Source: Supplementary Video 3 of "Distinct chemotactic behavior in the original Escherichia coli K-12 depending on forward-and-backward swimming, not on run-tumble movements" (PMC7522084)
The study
The authors compare ATCC10798, one of the original E. coli K-12 clones, with W3110, a K-12 derivative that is wild-type for chemotaxis. They examine how the cells swim, the shape of their flagellar filaments and how their flagellar motors turn.

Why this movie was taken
To record swimming and flagellar rotation of single cells at the same time. Cells were labelled with biotin and Cy3-streptavidin to make the flagellar filaments fluorescent (white on black); cell bodies are also visible. Left panel: ATCC10798. Right panel: W3110. Cells are in liquid in a flow chamber at room temperature, with BSA in the buffer, filmed by fluorescence microscopy with an EMCCD camera at 400 frames per second (2.5 ms apart). There are 300 frames, about 0.75 s; the clock at lower right appears to be in seconds and is partly cut off late in the movie. Scale bar (top left) 5 µm.

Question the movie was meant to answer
How do the cell body and flagellar filaments move during swimming in each strain, and do the two strains differ?

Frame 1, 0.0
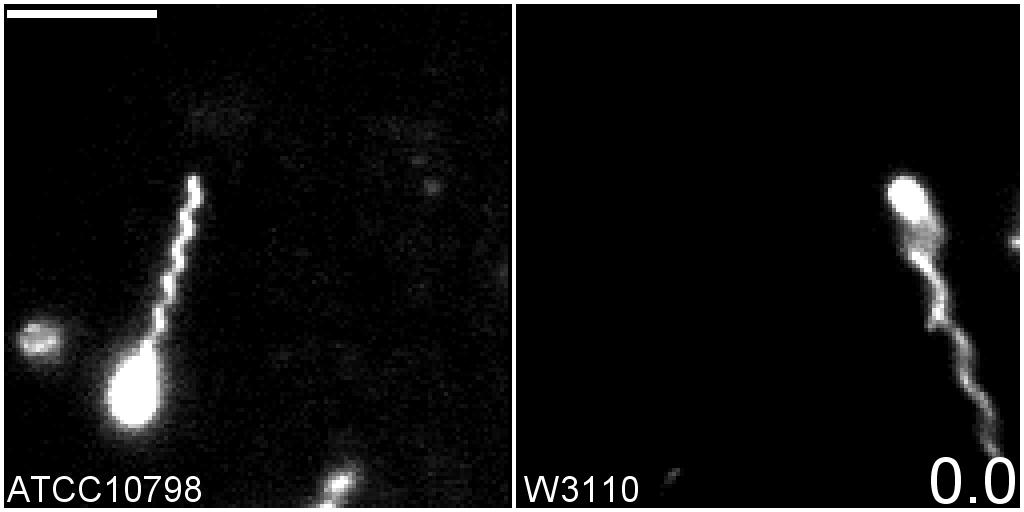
E. coli swims by turning helical flagellar filaments, each driven at its base by a reversible, ion-powered rotary motor and coupled to it by a flexible hook. In well-studied strains, counterclockwise rotation gathers left-handed "normal" filaments into a bundle that pushes the cell (a run), while the body counter-rotates to balance torque. When CheY-P switches motors clockwise, filaments leave the bundle and may change helical form, and the cell tumbles. Filament shape matters because handedness and rotation direction together decide whether a filament pushes or pulls. At 400 frames per second, the movie can follow shape, rotation and travel in one cell.

Here the ATCC10798 cell carries a single tight helix from one end of its body, about 5–6 µm long with a pitch near 1 µm. That pitch suggests the "curly" form, known from other work to be right-handed, although handedness cannot be read here. The W3110 cell trails a longer, looser helix, with waves of roughly 2 µm, closer to the normal form. A small side projection partway along it may be a second filament joining the bundle. Both cells hold their filaments together along one axis, consistent with swimming, but one frame cannot show rotation or direction of travel.

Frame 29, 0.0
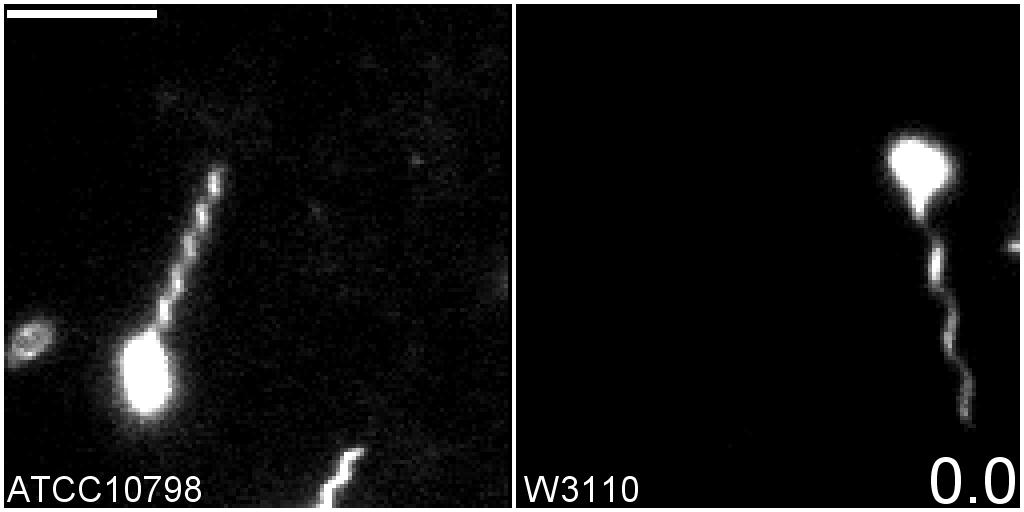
The two cells drive themselves with waves that run in opposite directions, so one helix pulls and the other pushes. The ATCC10798 cell travels filament-first, moving about 0.5 µm toward its filament tip over roughly 70 ms (about 7 µm/s), while its crests run from the free tip back toward the body at about 95 Hz, a quarter turn per frame. Water driven backward over the body in this way would pull the cell forward. W3110 travels body-first at near 18 µm/s, and its bundle sends waves from body to free end at about 90 Hz, as in a conventional run. Bulk flow is unlikely to explain ATCC10798's motion, because a dim cell beside it drifts a different way.

Wave direction alone does not give handedness. In a surface recording of ATCC10798 from the same study, however, the filament has the same 1.1 µm spacing and its strokes slant like a filament captioned right-handed curly. If this helix is also right-handed, its motor is turning counterclockwise.

W3110's body swings repeatedly from side to side, as expected when it counter-rotates against an off-axis bundle. Its bundle is thicker near the body and briefly shows separate strands there, strengthening the idea of more than one filament.

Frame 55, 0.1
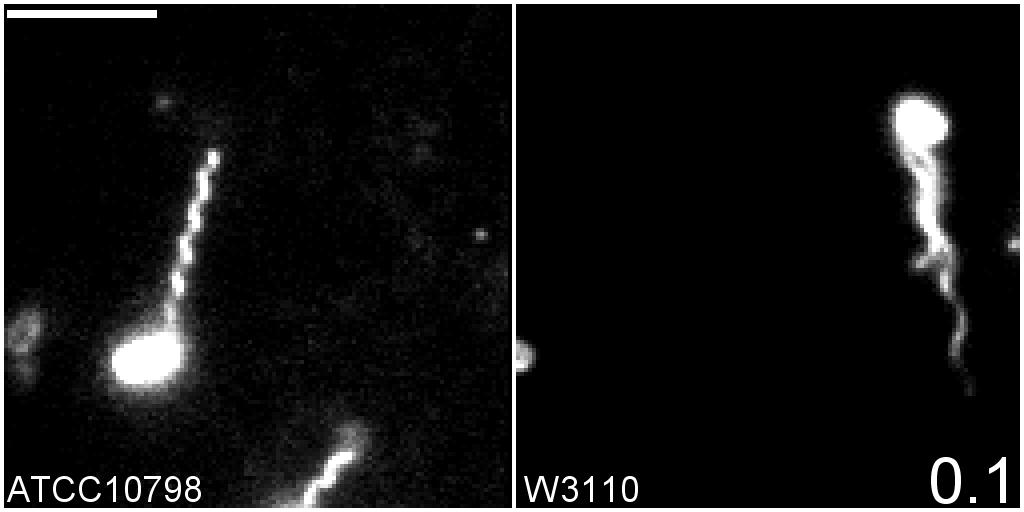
Both cells keep swimming as before: ATCC10798 is pulled filament-first at about 8 µm/s, with its helical waves still running from tip to body at about 105 Hz, while W3110 is pushed body-first at about 20 µm/s. ATCC10798's body swings from leaning about 20° to one side of its filament to about 55° on the other, while the helix stays straight and tightly coiled and its axis tilts only a few degrees. A slow roll of a body attached off-centre would produce this swing, as expected if it counter-rotates against the helix; the flexible hook probably lets the two differ in angle. A passive reorientation is also possible, since less than a full cycle is visible.

W3110 reveals at least two filaments. Near the body the strands briefly part into a loop and then lie together again, and a short end sticks out midway along the bundle, which supports the earlier idea of a shorter filament. The cell holds its course, so this looks like a loosely wound bundle turning rather than a tumble, although a single motor's brief reversal cannot be excluded.

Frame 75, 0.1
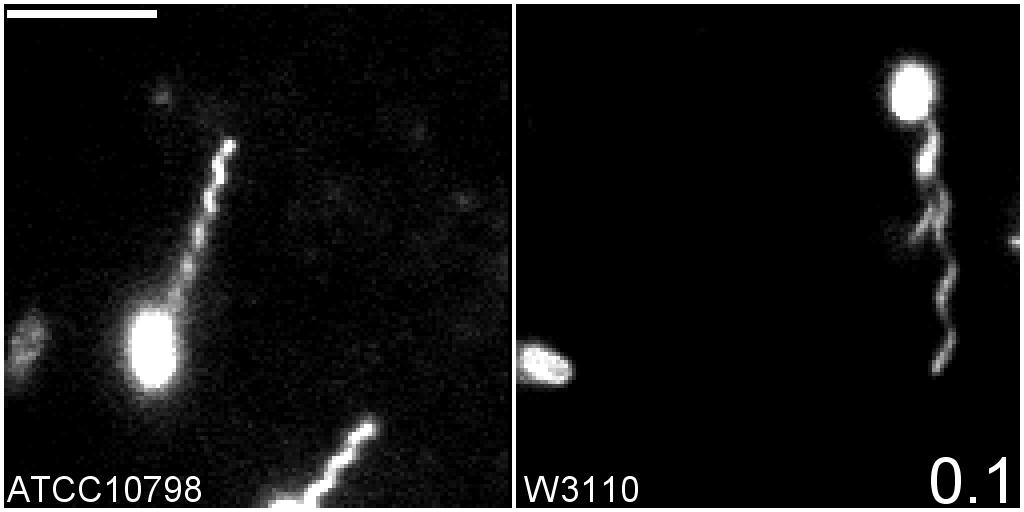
ATCC10798's body makes the return stroke of its slow swing, which favours counter-rotation over passive reorientation. Across roughly 50 ms the body turns from about 50° off its filament's axis to slightly past alignment, while the tight helix tilts only slightly, keeps sending waves from tip to body, and leads the cell forward at 7–10 µm/s. A flexible hook joining an off-centre body to a rotating filament would probably behave this way. The neighbouring ATCC10798 cell's filament also advances tip-first, and its tight coils likewise run from tip to body at about 85 Hz, so pulling is not peculiar to one cell.

W3110's body rolls much faster: it goes from round, probably seen end-on, to crosswise, then along the bundle within about 25 ms, while covering about 1 µm (near 20 µm/s). Its bundle lies closed at first, then parts into a loop, and the shorter filament's end splays out sideways again. Travel continues on course, so loose winding still fits better than a tumble, although one filament could be starting to leave the bundle.

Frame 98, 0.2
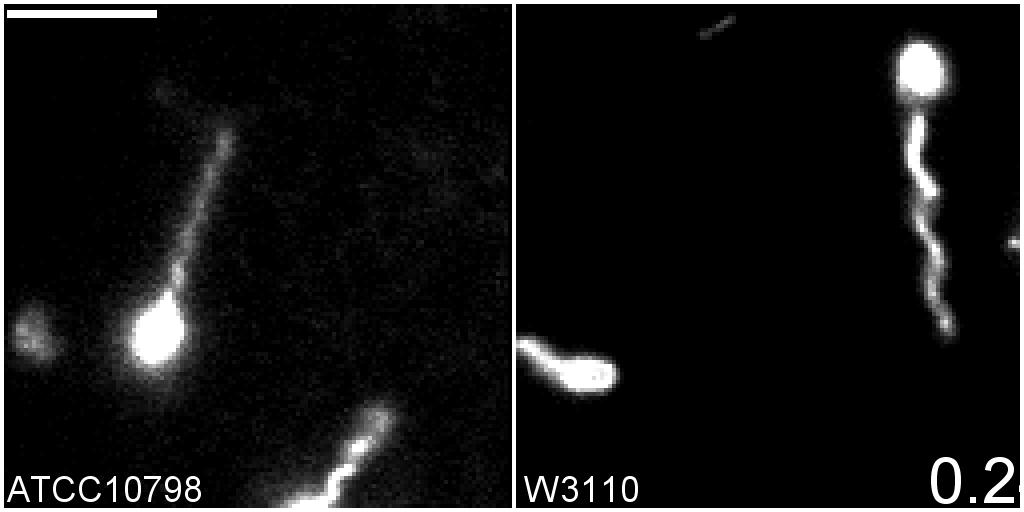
Both strains keep their modes of travel, and W3110's shorter filament settles back into the bundle, which weakens the idea that it was starting a tumble. Its splayed end folds against the longer filament, pokes out once more briefly, then lies along it, ending in a step midway down the bundle. All the while the cell stays on course, body first, at roughly 15–20 µm/s, and its body keeps rolling between crosswise, lengthwise and end-on views. A second W3110 cell enters body-first at about 25 µm/s, wobbling ahead of its trailing filaments, so pushing is not limited to one cell.

ATCC10798's body advances about 0.5 µm toward its filament (near 9 µm/s), turns closer to the filament axis and looks shorter, probably tipping out of plane as it rolls. The helix stays straight, but its outer coils blur while those by the body stay visible. The tip has probably left focus, so this is no evidence that the curly form changed.

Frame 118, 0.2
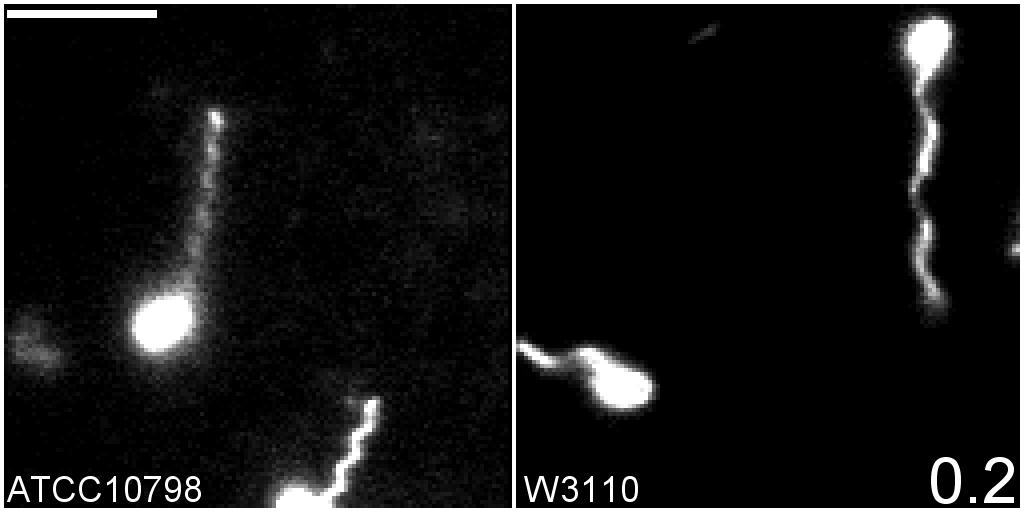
ATCC10798's slow body swing starts over, so it now repeats as a counter-rotating, off-centre body should. Within about 20 ms the body goes from nearly parallel to its filament to steeply oblique, then looks shorter by the end, while advancing about 0.4 µm filament-first (near 8 µm/s). The tip sharpens and fine coils reappear in the outer filament, supporting the view that it had only left focus and kept its curly form. Its waves still run from tip to body at about 100 Hz, so the motor has not reversed. The filament axis also turns by about 10°, probably wobble from the body's roll. The neighbouring ATCC10798 cell brings its body into view behind its tightly coiled filament, strengthening the case that it too is pulled.

Both W3110 cells are still pushed body-first, the first at about 16 µm/s and the second at more than 25 µm/s. The second cell's body rocks roughly every 20 ms as the filaments behind it bend to alternate sides, consistent with fast counter-rotation. The first cell's bundle repeatedly opens near the body and closes without a change of course, so still no tumble.

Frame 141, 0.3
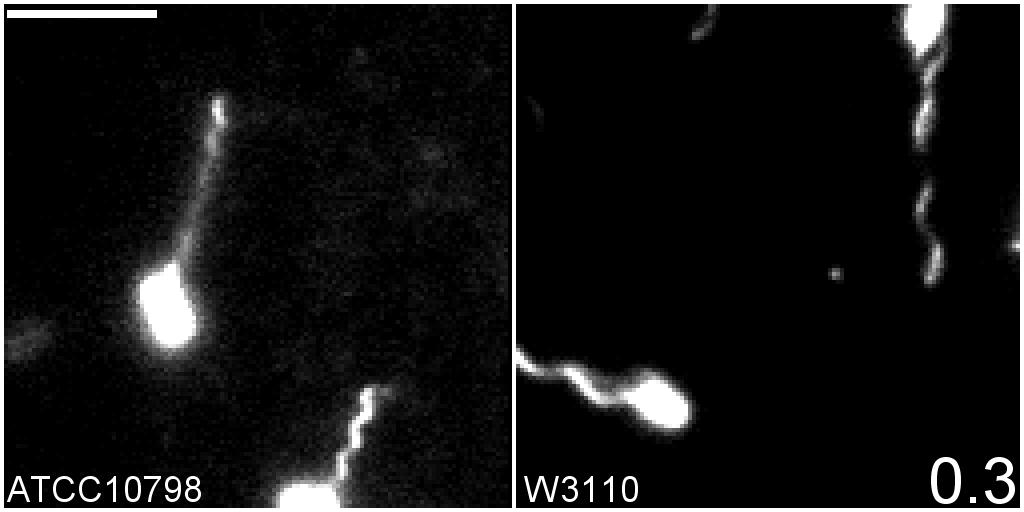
ATCC10798's off-centre body keeps rolling slowly while its helix pulls. Over about 55 ms the body swings from oblique on one side of the filament axis, through alignment, to leaning the other way, a change well beyond the filament's own tilt of a few degrees. Body and tip both advance about 0.5 µm filament-first (8–10 µm/s). The coils fade along the outer filament, but they came back after an earlier fade, so focus is likelier than a change of form. The neighbouring cell moves tip-first too, its tight coils clear up to where they join one side of its body.

The second W3110 cell covers about 1.3 µm body-first (near 24 µm/s), rocking several times as it goes. Its trailing filaments now show waves of roughly 2 µm, suggesting the normal form here as well. The first cell is leaving the field, still pushed. Its strands part again beside the body, and the brief gap midway is probably a stretch out of focus, since the far end keeps following the body.

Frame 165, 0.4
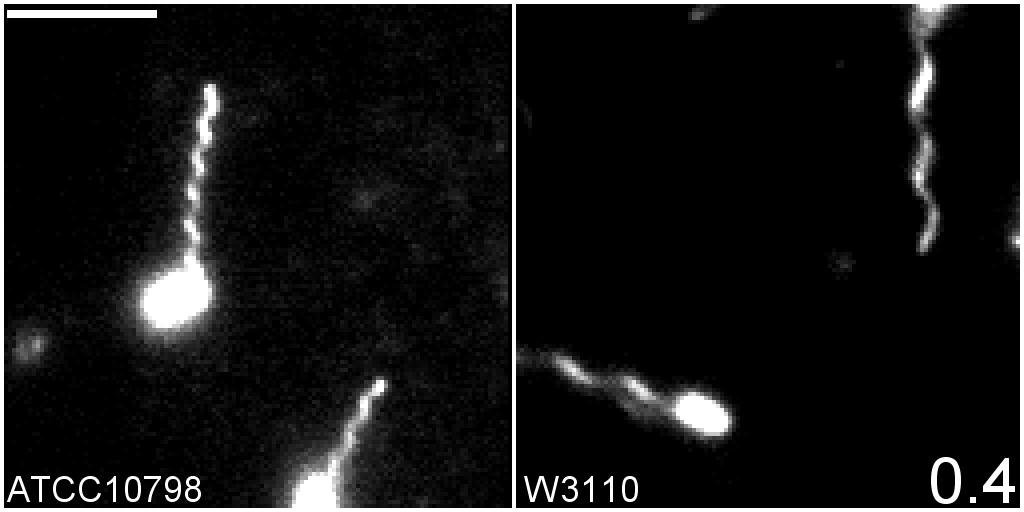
ATCC10798's body reverses its slow swing while the curly helix keeps pulling. Over about 60 ms the body goes from leaning about 30° to one side of the filament axis, through alignment, to about 45° on the other, while the filament tilts less than 10°. The swings so far have each taken about 80 ms, so a full roll takes about 0.16 s, or roughly 6 Hz. The filament itself turns at 80–90 Hz, an order of magnitude faster than the body, with waves still running from tip to body. Body and tip advance about 0.3–0.5 µm filament-first (5–8 µm/s). Tight coils of about 1 µm reappear along the whole filament, so the earlier fading was loss of focus. The neighbouring cell's body also turns behind its leading filament, suggesting it rolls too.

The second W3110 cell is pushed about 1.5 µm (near 25 µm/s), its body rocking through smaller angles. A faint extra strand beside its main bundle near the body suggests that it, too, has more than one filament. The first cell's bundle closes its gap within 10 ms, supporting the focus explanation; its strands then briefly loop apart and close as its far end follows the departing body at about 18 µm/s.

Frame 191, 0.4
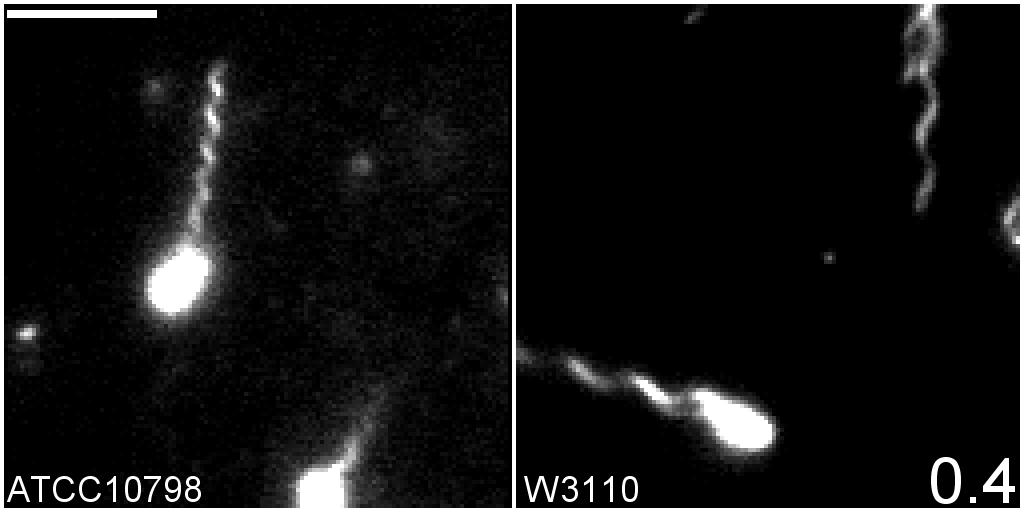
ATCC10798's body passes the turning point of its slow swing while the curly helix keeps pulling. The body leans about 50–65° across the filament axis for about 45 ms, then turns back toward it in the last 20 ms, advancing about 0.5 µm filament-first (near 8 µm/s). A steady roll seen from the side would slow at its extremes, but this pause is longer than the earlier ones. The filament is turning more slowly too, at about 70 Hz, so motor, helix and body may all be slowing together. The tight coils blur near the body while the tip stays sharp, again fitting changing focus. The neighbouring cell's filament fades with little forward progress in the plane, probably because it tilts out of focus.

The second W3110 cell is pushed about 1.5 µm (near 24 µm/s). Strands behind its body part into a loop and then overlap its rear, which strengthens the case for multiple filaments. The first cell's bundle follows it out at about 20 µm/s, its shorter filament's end briefly showing again, still without a tumble.

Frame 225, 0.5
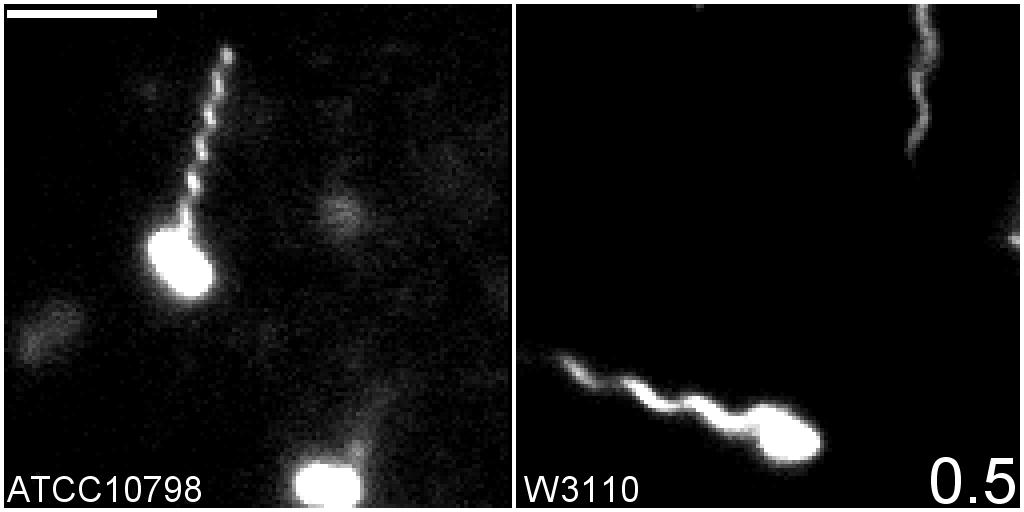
ATCC10798's off-centre body makes another stroke of its slow roll while the curly helix goes on pulling. Over about 80 ms the body turns steadily from leaning one way across the filament axis, through alignment, to leaning the other way, a swing of roughly 80–90°. The filament itself tilts only about 5°, as expected if a flexible hook lets body and helix counter-rotate at different angles. Together with the preceding pause, this half-roll took about 0.13 s rather than about 0.08 s, so the roll has slowed to about 4 Hz. The filament has slowed as well, to about 60 Hz from roughly 95 Hz at the start, which fits torque balance: a helix turning more slowly needs less body counter-rotation. Body and tip advance about 0.5–0.6 µm filament-first (near 7 µm/s), with 1 µm coils sharp along the filament at the end. The neighbouring cell's body also turns crosswise, supporting a roll there too.

The second W3110 cell is pushed about 1.5 µm (near 18 µm/s, slower than before). Its strands separate and rejoin beside the rocking body, while the trailing waves keep their roughly 2 µm pitch and its course stays straight, so there is still no sign of a tumble.

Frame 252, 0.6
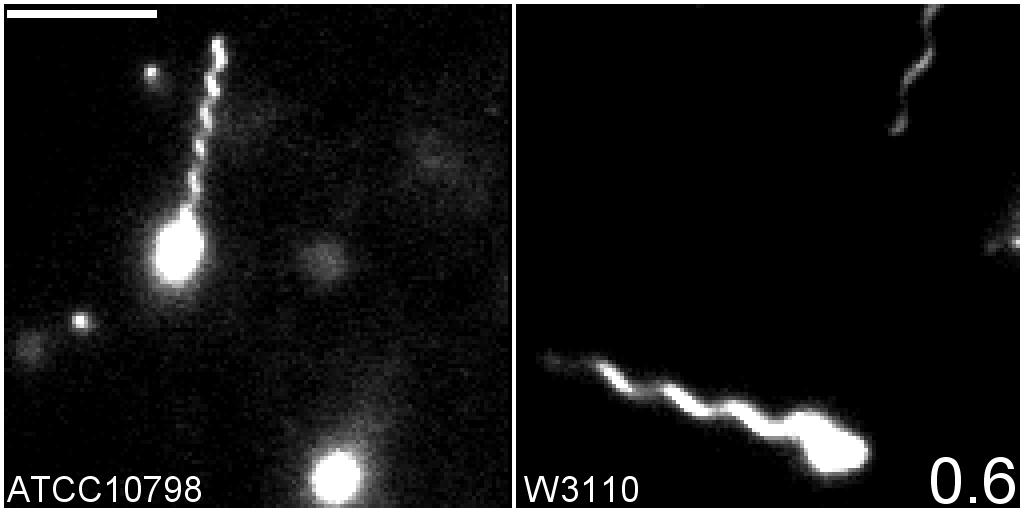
ATCC10798's body makes the return stroke of its slow roll while the curly helix keeps pulling. The body stays oblique for about 35 ms, then swings about 45° in the next 30 ms to just past the filament axis, while the filament tilts only a few degrees. This hold-then-swing repeats the earlier pattern and supports a slow, uneven counter-rotation. The filament's waves still run from tip to body at about 60 Hz, and body and tip advance about 0.4 µm filament-first (near 6 µm/s), with tight coils preserved. The neighbouring cell's body goes from crosswise to round, probably tipping end-on as it rolls.

The second W3110 cell is pushed about 1.6 µm (back to about 24 µm/s). Its body alternates between rounder and longer views about every 25 ms, suggesting a roll several times faster than ATCC10798's, although its bundle turns at a similar rate (about 65 Hz). Its bundle stays mostly closed behind the body, with strands parting only briefly, and keeps waves of about 2 µm. The first cell's departing filament briefly appears as separate slanted strokes, probably because shallow focus picks out one side of the helix; without knowing which side, its handedness remains unread.

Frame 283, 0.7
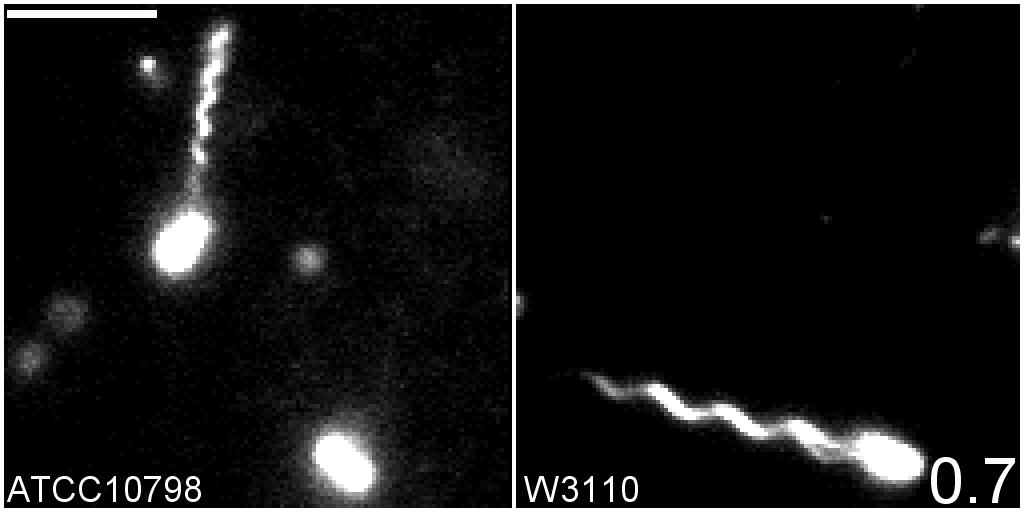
ATCC10798's body finishes its current swing and starts back while its helix keeps pulling. From near alignment with the filament, the body goes on to lean roughly 40–50° across it over about 45 ms, then turns partly back; the filament's own tilt changes by only a few degrees. With the part already made, this swing covers about 90° in 0.11 s, so it is as wide as the earlier ones and again slower than the first. The filament turns at about 70 Hz with waves still running from tip to body, and the cell advances about 0.3–0.4 µm filament-first (near 5 µm/s, slightly slower than before). Its tight coils persist, fading only beside the body, probably through focus. The neighbouring cell's body changes from round to elongated, supporting the end-on reading, and moves about 0.6 µm in the direction its faint filament pointed.

The second W3110 cell is pushed about 1.8 µm body-first (near 24 µm/s) on a straight course. Its 2 µm waves follow the body, while strands part beside it and rejoin, then part again: a loosely gathered bundle that keeps delivering thrust, not a tumble. The first cell's filament has almost disappeared, leaving the field and probably the focal plane too.

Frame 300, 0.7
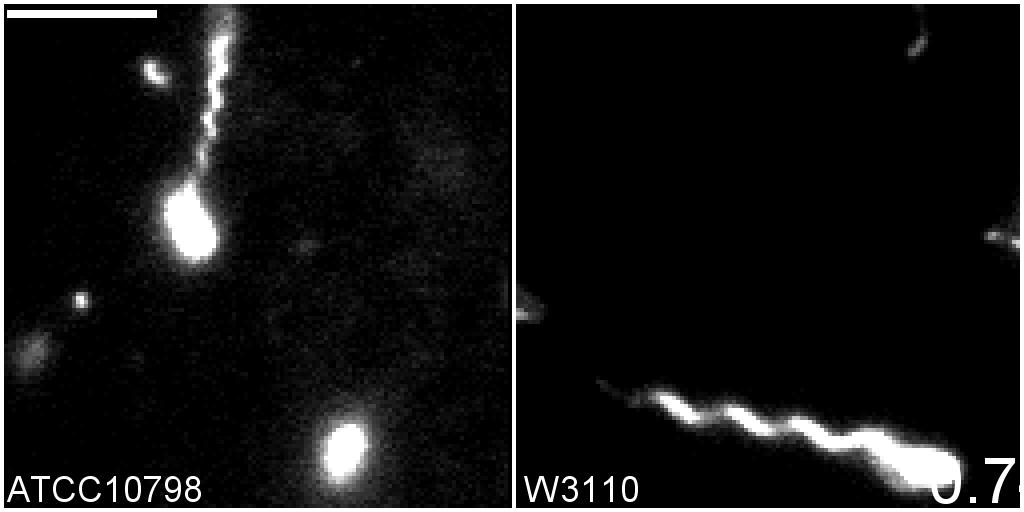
ATCC10798's off-centre body makes the return stroke of its uneven roll while the curly helix pulls it on. Over about 40 ms the body swings some 50°, through alignment to the opposite lean, while the filament tilts only a few degrees and its waves still run from tip to body at about 70 Hz. The cell advances about 0.3–0.5 µm filament-first (8–12 µm/s, the higher figure inflated by the turning body), and the tip reaches the edge of the field. The neighbouring body swings similarly.

The second W3110 cell is pushed about 1.1 µm (near 25 µm/s). A strand swings out beside the body on one side, then on the other, then on the first again within about 25 ms, matching the rhythm of its body's rocking. This supports filaments anchored at different body sites being carried around, rather than leaving the bundle.

To the end, the sampled ATCC10798 cells are pulled and W3110 cells pushed, without a clear tumble; ATCC10798's wave never reversed, so its motor showed no switch. W3110's faster roll probably reflects more torque from several motors, whereas a thin curly helix turning at a similar rate needs little. Handedness is still inferred from form, not read here.

